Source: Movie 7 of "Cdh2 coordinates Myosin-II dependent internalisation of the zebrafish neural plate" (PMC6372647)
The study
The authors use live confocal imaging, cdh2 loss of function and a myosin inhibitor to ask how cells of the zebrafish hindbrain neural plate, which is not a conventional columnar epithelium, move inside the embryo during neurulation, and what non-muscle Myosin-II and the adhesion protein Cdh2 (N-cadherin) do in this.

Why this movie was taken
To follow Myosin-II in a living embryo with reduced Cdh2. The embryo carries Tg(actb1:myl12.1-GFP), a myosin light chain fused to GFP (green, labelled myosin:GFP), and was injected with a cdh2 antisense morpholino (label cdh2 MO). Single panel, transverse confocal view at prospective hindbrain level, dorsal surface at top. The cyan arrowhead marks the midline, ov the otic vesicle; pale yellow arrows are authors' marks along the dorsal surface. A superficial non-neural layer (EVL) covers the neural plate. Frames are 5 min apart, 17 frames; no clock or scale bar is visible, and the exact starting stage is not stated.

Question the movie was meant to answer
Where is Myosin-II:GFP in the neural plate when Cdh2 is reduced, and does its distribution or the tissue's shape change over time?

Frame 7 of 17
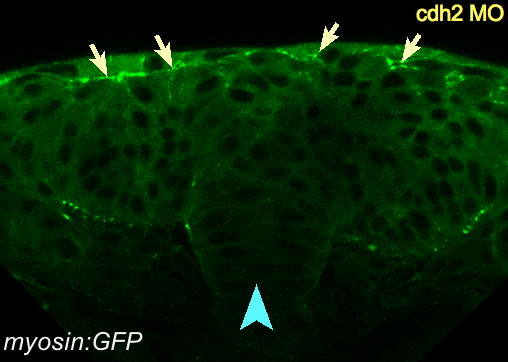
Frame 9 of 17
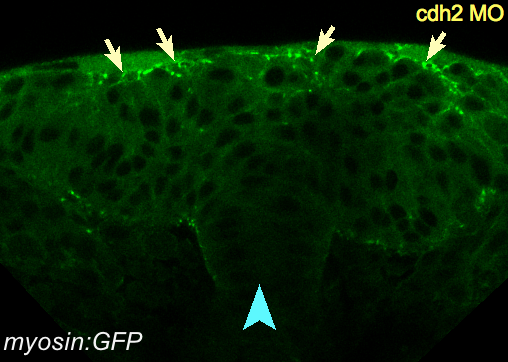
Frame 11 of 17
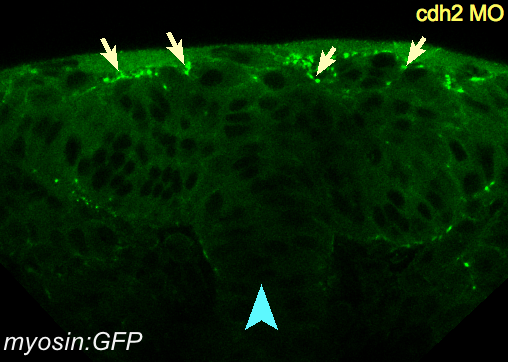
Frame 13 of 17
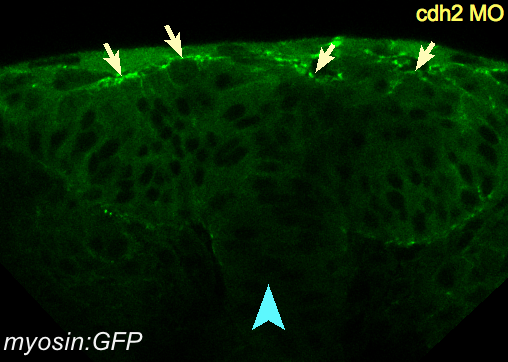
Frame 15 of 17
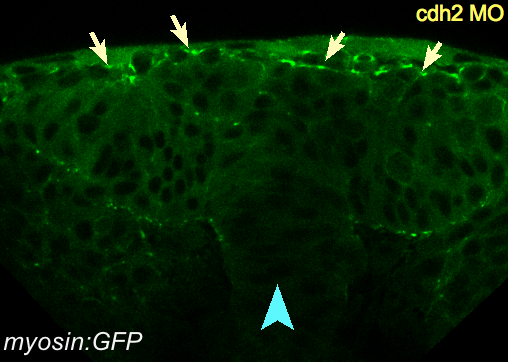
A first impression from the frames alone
A wing organises as a fan around its own lateral myosin centre. Seen: fine borders and slender nuclei fan down from the lateral superficial myosin around frames 7-8, 12-13 and 15. In frame 15 they point to a compact focus in a small surface notch, while beaded myosin outlines the wing's rounded base. Inference: local apical-basal order may form around an off-midline centre instead of the shared midline, so each wing could become a separate small epithelium. This could be an early route to duplicated apical domains or lumens. Alternatives are passive tapering at a bent surface or oblique sectioning.

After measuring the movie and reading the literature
Brain-plate side cells fan outward, not toward myosin
In one zebrafish embryo short of the adhesion protein N-cadherin, cells in a side part of the brain plate briefly splay like a fan instead of leaning to the midline, but they simply stand upright on their curved base better than they point at the myosin patch above them.

The test the claim most needs came out against it. If a wing organises around its own myosin centre, cell axes should fit that centre better than simple geometry does. In the left wing, frames 7-15, nuclear axes fit the myosin maximum better than the midline in 9 of 9 frames, but better than a plain vertical in only 2 of 9 and better than the normal to the curved base in only 1 of 9 (scores 0.35 focus, 0.05 midline, 0.41 vertical, 0.50 basal normal). Two other needed tests, apical polarity at the focus and a local perturbation, cannot be run on these movies.

What is seen is a fan. In frames 12-15 the left wing's lateral half leans 33 degrees more than its medial half, and the axes meet at x=150 (CI 140-165, midline 262). In frames 7-11 it is weak and depends on the region chosen; by frames 16-17 it is lost; in frames 1-6 a splay is already there. The fan centre lies 2-24 px from the myosin maximum in frames 12-15, which is the best evidence for a link.

The right wing goes against the claim early: in frames 7-11 its cells prefer the midline to the brightest myosin in 5 of 5 frames. In frames 12-15 they prefer the focus to the midline in 4 of 4, but fit the basal normal equally well. A bright EVL cell lies over the left focus, so its owner is uncertain.

The mutant membrane movie shows off-midline splay in its right wing in 9 of 9 sampled frames; its left wing fades. Wild-type cells mostly aim at or across the midline.

So, in these two embryos, wing cells fail to turn to the midline and stand roughly upright on a rounded base, about 75% likely as the full account. The cause is untested.

The source paper already shows lateral myosin 25-60 um off the midline (Fig. 7b) and, at 18 hpf, palisaded wings under a continuous dorsal ZO-1 line rather than a point (Fig. S1d). It measures transverse cell angle in wild type only (Fig. 1d). A review already describes disordered ectopic apical planes in unconverged N-cadherin mutant plate. What is left as new is a modest early description of the wing's cell axes.

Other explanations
1. A local myosin/apical centre organises the wing (first reader). For: focus beats midline in 9 of 9 left frames; close match and notch in frames 12-15; right wing fits its focus 0.54 in frames 12-15. Against: loses to basal-normal in 8 of 9 and to vertical in 7 of 9 left frames; 0 of 5 right-wing frames 7-11 prefer the focus to the midline; no polarity marker or perturbation. About 10%.
2. Transient ectopic internalisation pulling a local wedge, as in source Fig. 7c. For: notch, short life. Against: no cell followed inward, fan spans most of the wing. About 8%; overlaps with 1.
3. Oblique or drifting section. For: left-right difference, arrowhead drift x 241 to 284, nuclei cannot be tracked. Against: same splay in the mutant membrane movie. About 7% as the whole cause; likely adds to the asymmetry.
4. The left focus belongs partly to the EVL or rounded superficial cells: a bright EVL cell lies right over it. Concerns ownership of the focus, not the fan. In wild type, myosin puncta are found beneath the EVL (Fig. 4b), so it need not be EVL.

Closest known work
Nearest opened: PMC2791883 (review). It says non-converged lateral plate forms ectopic apical/junctional planes, less ordered in N-cadherin mutants, lying between superficial and deep surfaces. Same: off-midline organisation after failed convergence. Left as new: only the measured early splay of cell axes in the wing at about 13 hpf.
PMC6372647 (source, opened): same lateral myosin, T shape, late abnormal ZO-1; no wing axes.
PMC3623869 (opened): ectopic neural cysts; cites ectopic rosettes in cdh2 mutants; later stage.
PMC12509490 (opened): surface oscillations in cdh2 mutants, dorsal view; no transverse axes in the passages read.
PMC7846805 (opened): paired lateral hingepoints with wedge cells in wild-type forebrain, keeping their wedge shape when myosin is blocked; another case of an off-midline wedge not tied to myosin.
PMC9753465 (opened): cites disrupted apical domain after N-cadherin loss. PMC10659374 (opened): vangl2, no equivalent in the passages read.
PMC3545300 not available. Lele 2002, Hong and Brewster 2006, Tawk 2007 not read.

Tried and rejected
Free 2D centre per frame: too poorly bounded; the centre was then held to a dorsal line, three heights tested. Automatic focus detection jumps in frames 1-6 (left x 40-183), at left frame 11 (x=188) and in the right wing, where it switches between medial and lateral patches; this lowers the focus score in those frames, though excluding frame 11 still leaves basal-normal ahead in 7 of 8. Rejected: 'starts at frame 7' (splay exists in 1-6); 'organises around the myosin'. Separate lumens cannot be tested: no polarity marker, too early. Nuclear p values are optimistic because nuclei recur. One embryo, one section. My first report called the link partly supported; the direct model comparison in a check withdrew that.

